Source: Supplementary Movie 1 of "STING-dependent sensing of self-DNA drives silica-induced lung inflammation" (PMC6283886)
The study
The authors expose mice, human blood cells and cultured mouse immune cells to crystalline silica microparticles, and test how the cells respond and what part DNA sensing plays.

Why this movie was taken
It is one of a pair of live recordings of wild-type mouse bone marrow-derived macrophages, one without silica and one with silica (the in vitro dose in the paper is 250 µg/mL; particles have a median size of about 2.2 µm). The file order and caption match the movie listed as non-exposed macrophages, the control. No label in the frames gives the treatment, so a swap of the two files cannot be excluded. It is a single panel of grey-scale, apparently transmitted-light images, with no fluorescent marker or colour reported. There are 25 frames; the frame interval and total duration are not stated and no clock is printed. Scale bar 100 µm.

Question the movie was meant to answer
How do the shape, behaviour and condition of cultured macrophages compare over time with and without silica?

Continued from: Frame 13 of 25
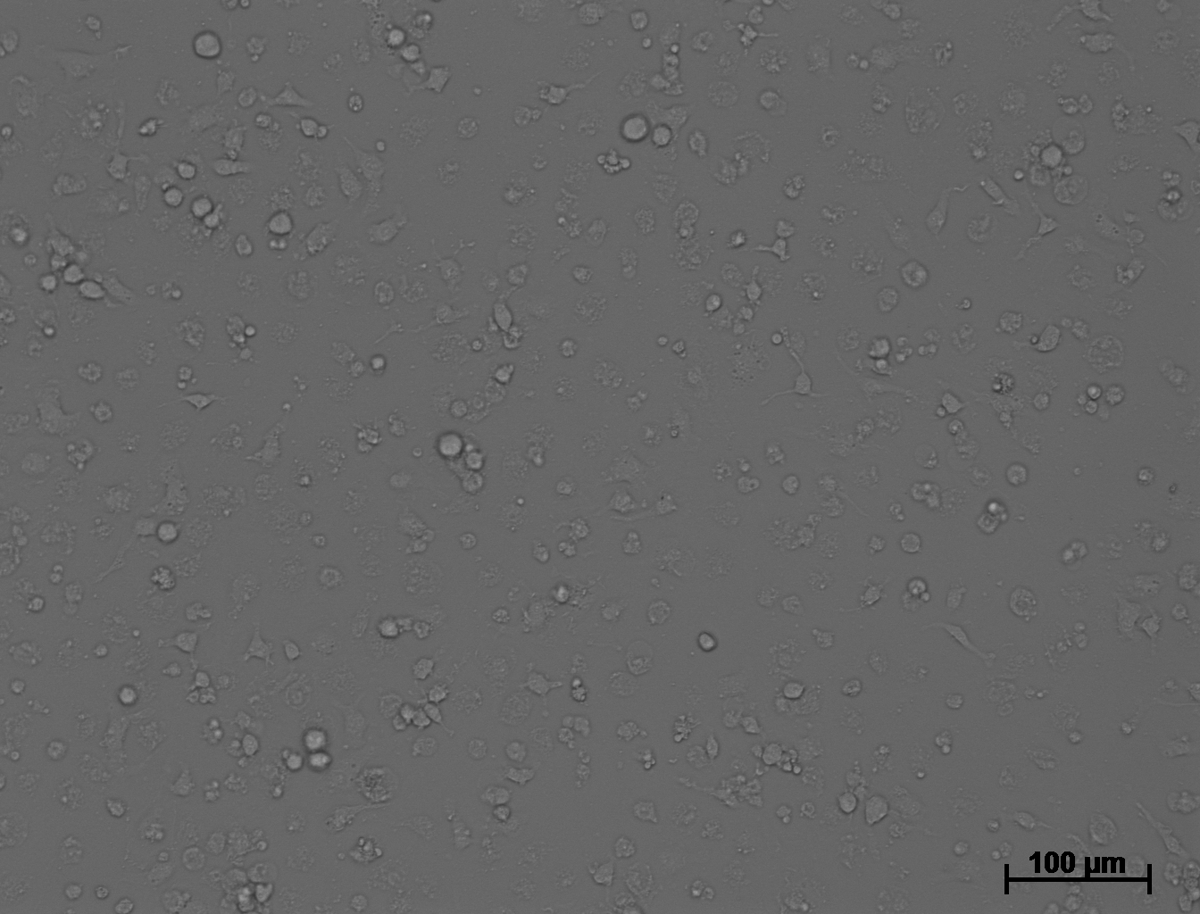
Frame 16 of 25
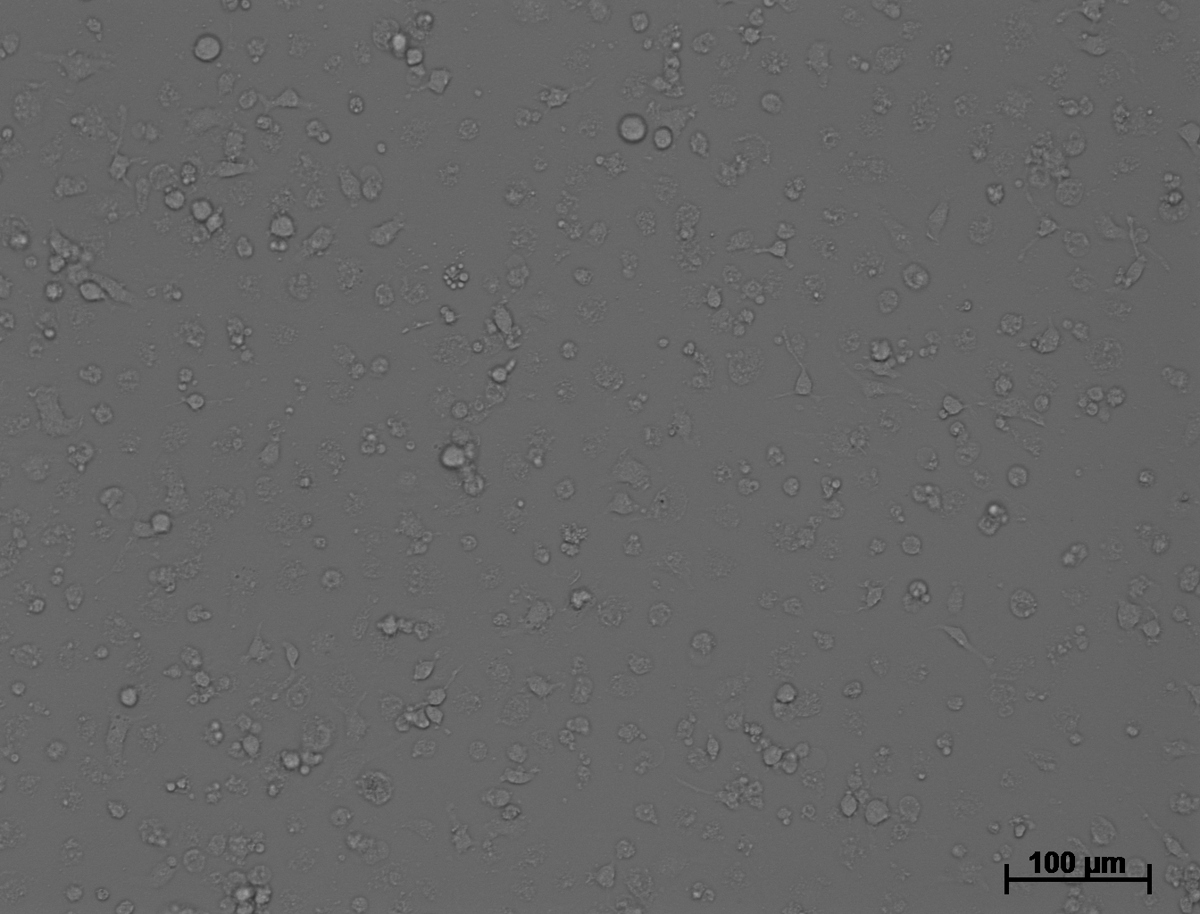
Macrophages in this culture still act in opposite ways: a few reach out while others swell or break into beads. In one step an isolated refractile round cell below centre turns broad, pale and granular, with a faint smooth blister beside it, and then hardly changes. Toward the centre, small angular cells become wide, thin-rimmed discs, again in one step. Spreading could widen a cell, but the smooth blisters and the stillness afterwards favour swelling with membrane failure.

In a cluster low in the field and left of the midline, one cell extends a long process and keeps it, so that cell is alive. At the lower left, one rounded cell of the pair collapses into small lobed bodies, then the other turns pale and granular; the last refractile body of the upper-right trio also gives way to pale, lobed material. In the last step a star-shaped cell above centre and an angular cell near the centre become beaded, probably apoptotic fragmentation.

The bipolar cell at the left now has a round body between thread-like processes. The large granular disc at the lower left keeps its outline. About 70% of the cell-covered area is unchanged between frames, yet no wave of lysis spreads from cell to cell.

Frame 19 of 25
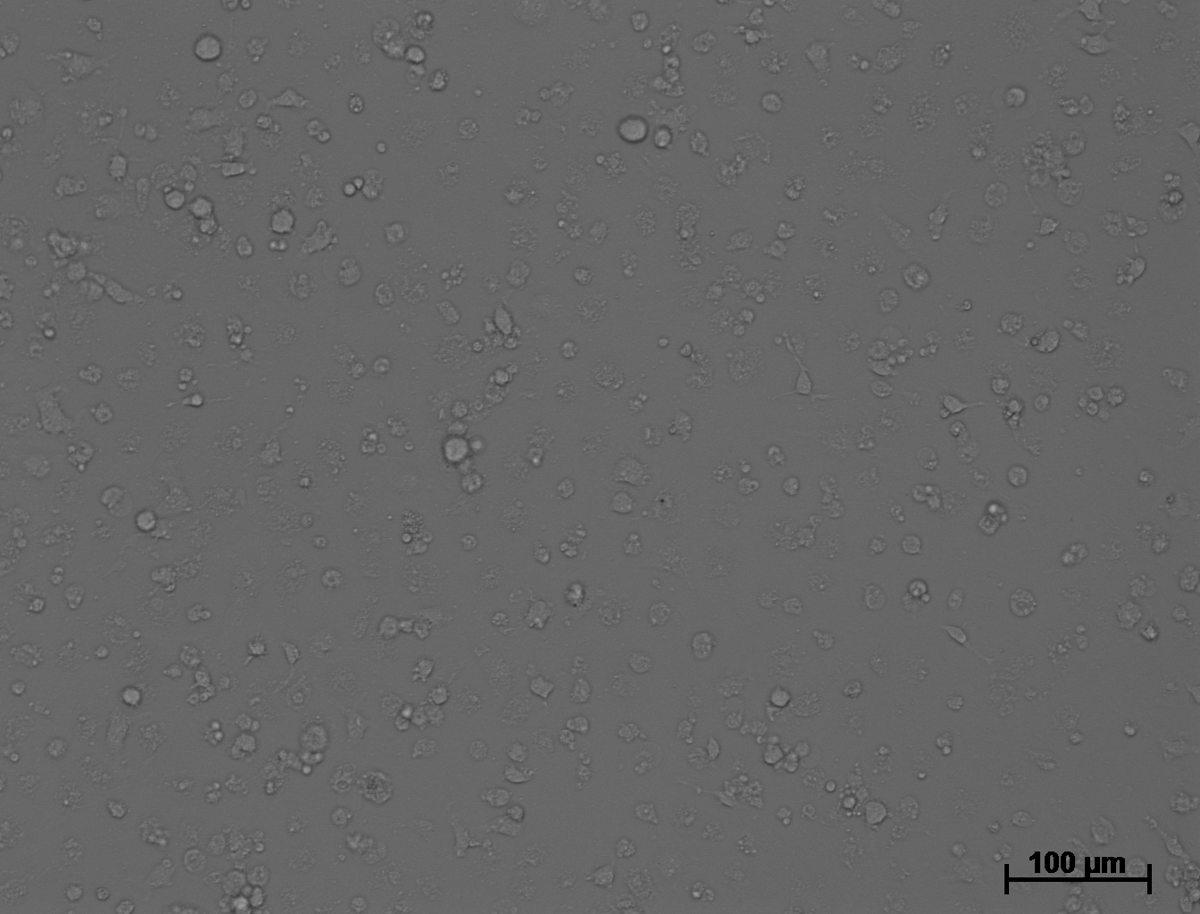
Over this interval more macrophages lose polarity than gain it, and several go on to fragment. Cells with long processes in the upper left, right of centre and upper right draw them in and end compact, as expected when adhesions fail and actomyosin contracts. This could be reversible rounding or an early step of death. In the last step, a triangular cell at the lower left shrinks to a small, spiky body, while a pale granular cell nearby becomes a bead cluster.

The beaded cell above centre does not re-spread; its beads loosen and fade, strengthening the case for apoptotic fragmentation, perhaps followed by membrane failure. One of a closely spaced pair near the lower right also breaks into beads, while its partner stays intact, so death still does not spread by contact.

The bipolar cell followed since the start keeps thin processes on both sides of its now rounded body and changes their length, so it is still active. In the upper right a refractile round body appears where a flat granular cell lay, then carries faint smooth blisters on two sides. The flat cell may have rounded up, or another cell may have arrived; the blisters suggest its membrane is failing. More than three quarters of the cell-covered area is unchanged between the last two frames.

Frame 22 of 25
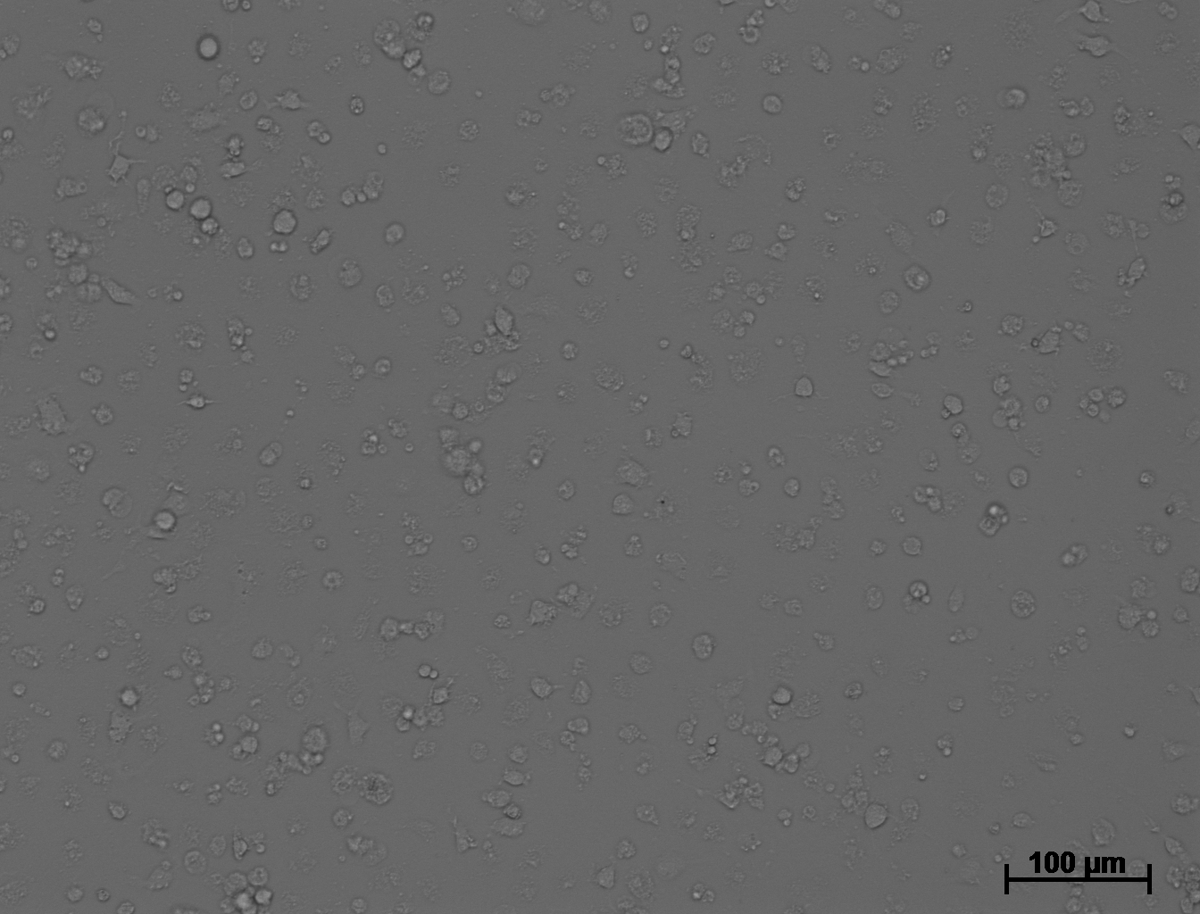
Rounding, and perhaps even beading, can reverse in some macrophages here, while others go on to fragment or swell. In the upper left a compact cell re-extends branched processes and becomes star-shaped. Just below centre a beaded cell gathers into a triangular body and then broadens, as renewed actin protrusion and adhesion would allow, although a neighbour touches it and identity is not certain. The bipolar cell at the left retracts almost completely, then shows short processes on both sides again.

Right of centre, a long-tailed cell and a star-shaped one become compact, the first keeping only thin side threads. Close by, a beaded cell gains a smooth round blister that persists, and a flat cell below the bipolar cell rounds up with a similar blister, which then shrinks but remains. Swelling after membrane damage fits these better than protrusion. Two oval cells toward the right edge turn beaded, and the beaded member of the lower-right pair disperses while its partner remains intact, favouring apoptotic fragmentation there.

The large refractile cells in the central cluster and at upper centre each turn abruptly pale and granular, one after the other. Membrane failure is likely for these, though spreading is not excluded. About four fifths of the cell-covered area is now static between frames, with fates still decided cell by cell.

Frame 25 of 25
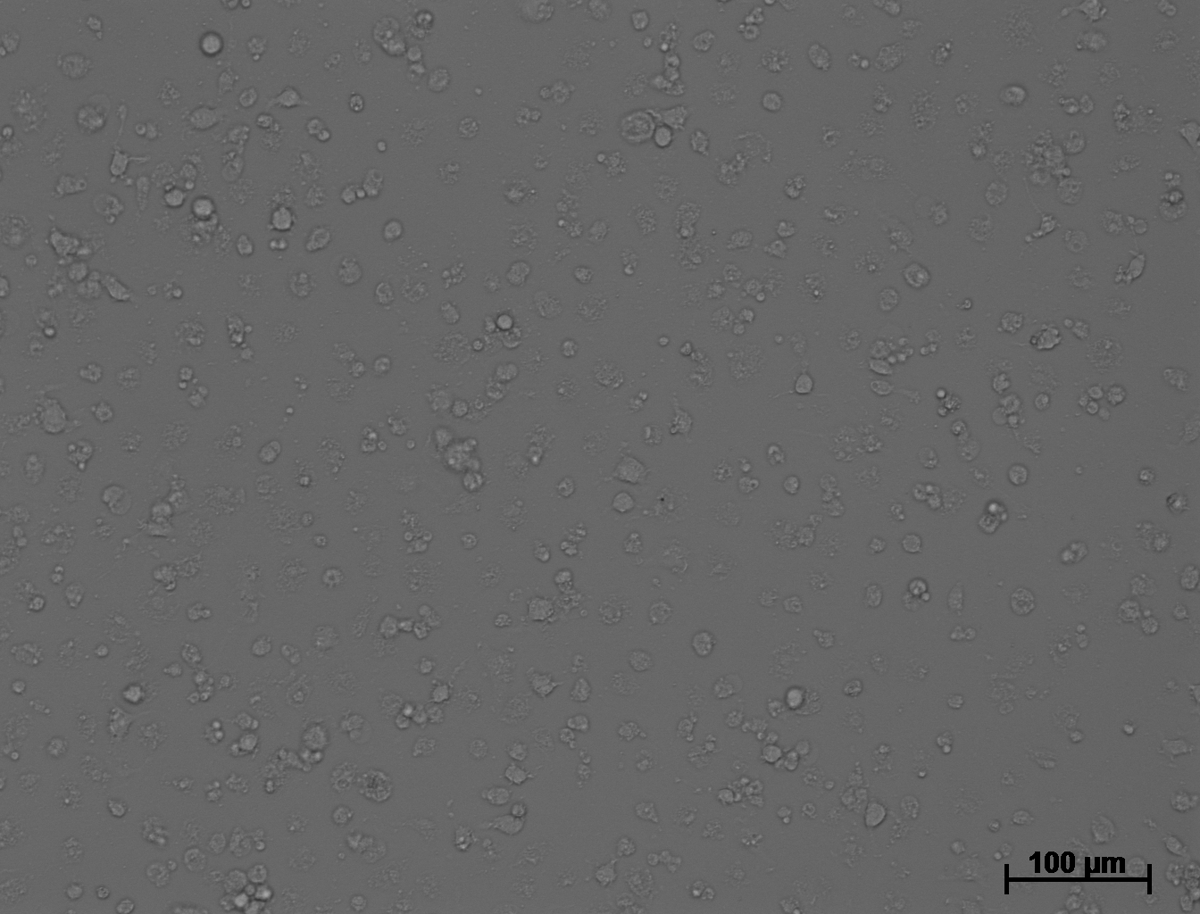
The macrophages end the movie mostly still and without polarity, and only a minority change shape. About 86% of the cell-covered area is unchanged between the last two frames. Below the central cluster, toward the lower edge, a cell contracts, then broadens again with a tapered tail, so adhesion and actin-driven polarisation still work there. A lobed body beside the left-hand cluster gathers into a broad angular cell, which also looks active.

The losses are more telling. The bipolar cell at the left, long followed as a survivor, gives way in one step to a pale lobed body with a small blister, then no longer moves. A flat triangular cell at the lower left rounds off with a faint blister beside it. The cell below centre that had seemed to recover from beading shrinks to a small body over loose fragments. Right of centre, a compact round cell abruptly becomes a few dense beads, probably through apoptotic fragmentation, and a refractile cell at the left turns irregular, then pale and lobed. The pale upper-centre cell keeps its outline without spreading further, which leans toward membrane failure.

This is deterioration without silica, so silica damage must be judged beyond it; without a clock or viability marker, its rate is unknown.

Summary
Bone marrow-derived macrophages crawl, sample and engulf by balancing integrin adhesion and actin protrusion against actomyosin contraction. In frames 1–7 this machinery is busy: after drift correction only about 15–30% of the cell-covered area is unchanged from one frame to the next. Isolated losses begin early, with one spindle apparently collapsing into beads by frame 2. From about frame 7, two patterns recur: elongated cells break into beads, and flat or rounded cells swell smooth, thin-walled blisters or turn abruptly pale and granular, then stay in place.

The culture quietens steadily. The unchanged area rises to about 60% by frames 10–13, 74% by 16–17 and 86% by 24–25. One long bipolar cell shows the decline: about 65 µm long at frames 2–5, it shortens, rounds between thread-like processes by frame 16, and becomes a still, blistered body at frame 23. A few cells still re-extend processes to the end. The losses are scattered rather than a spreading wave, but together they are a culture-wide decline, probably including substantial death. Times are frame numbers only, and focus differs in the first few frames, so the trend from frame 4 onward is safer.

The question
The movie describes the unexposed condition, and its partner shows that the files are not swapped: the partner contains dense dark grains from its first frame, many of them gathered on or in cells within a few frames, while this movie has none. Early control macrophages are attached, varied in shape and motile; later ones are compact, beaded or pale and granular, and mostly still. The silica culture becomes still as well, although its grains dominate the image and the two rates cannot be compared directly. Loss of movement in these recordings is therefore not specific to silica. Light exposure, poor temperature or CO₂ control, or lack of growth factor could cause it; nothing here tells them apart. The distinctive feature of the partner is particle loading of the cells; extra killing by silica would need a viability measure.

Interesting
1. Thin-walled blisters appear within one frame, one about 28 µm across around a granular centre, and are followed by stillness (frames 8–23). This favours lytic membrane failure over spreading. In other work, macrophages dying by pyroptosis stop moving and swell rounded membrane extrusions when gasdermin pores open (PMC5682879), and balloon-like protrusions also accompany membrane failure in necroptosis (PMC6294780), so the shape alone does not name the pathway. Propidium iodide, LDH release, and gasdermin D- or MLKL-deficient cells would separate these.

2. Rounding reverses in some cells (frames 20–25), so shape alone would overcount death. Recovery from beading is less secure: the best candidate broadens by frame 22 but is small and surrounded by fragments at frame 25. Sparse membrane labelling with a caspase-3 reporter and shorter intervals would test whether recovery follows blebbing alone.

3. Some bead clusters dwindle to specks that then persist (frames 10–25), and many dead-looking bodies stay where they formed. Clearance by neighbours may fail as motile macrophages decline; this is a guess, since no uptake was seen and fragments may drift. Mixing pHrodo-labelled with unlabelled macrophages, with or without blocking phosphatidylserine recognition, would test it.

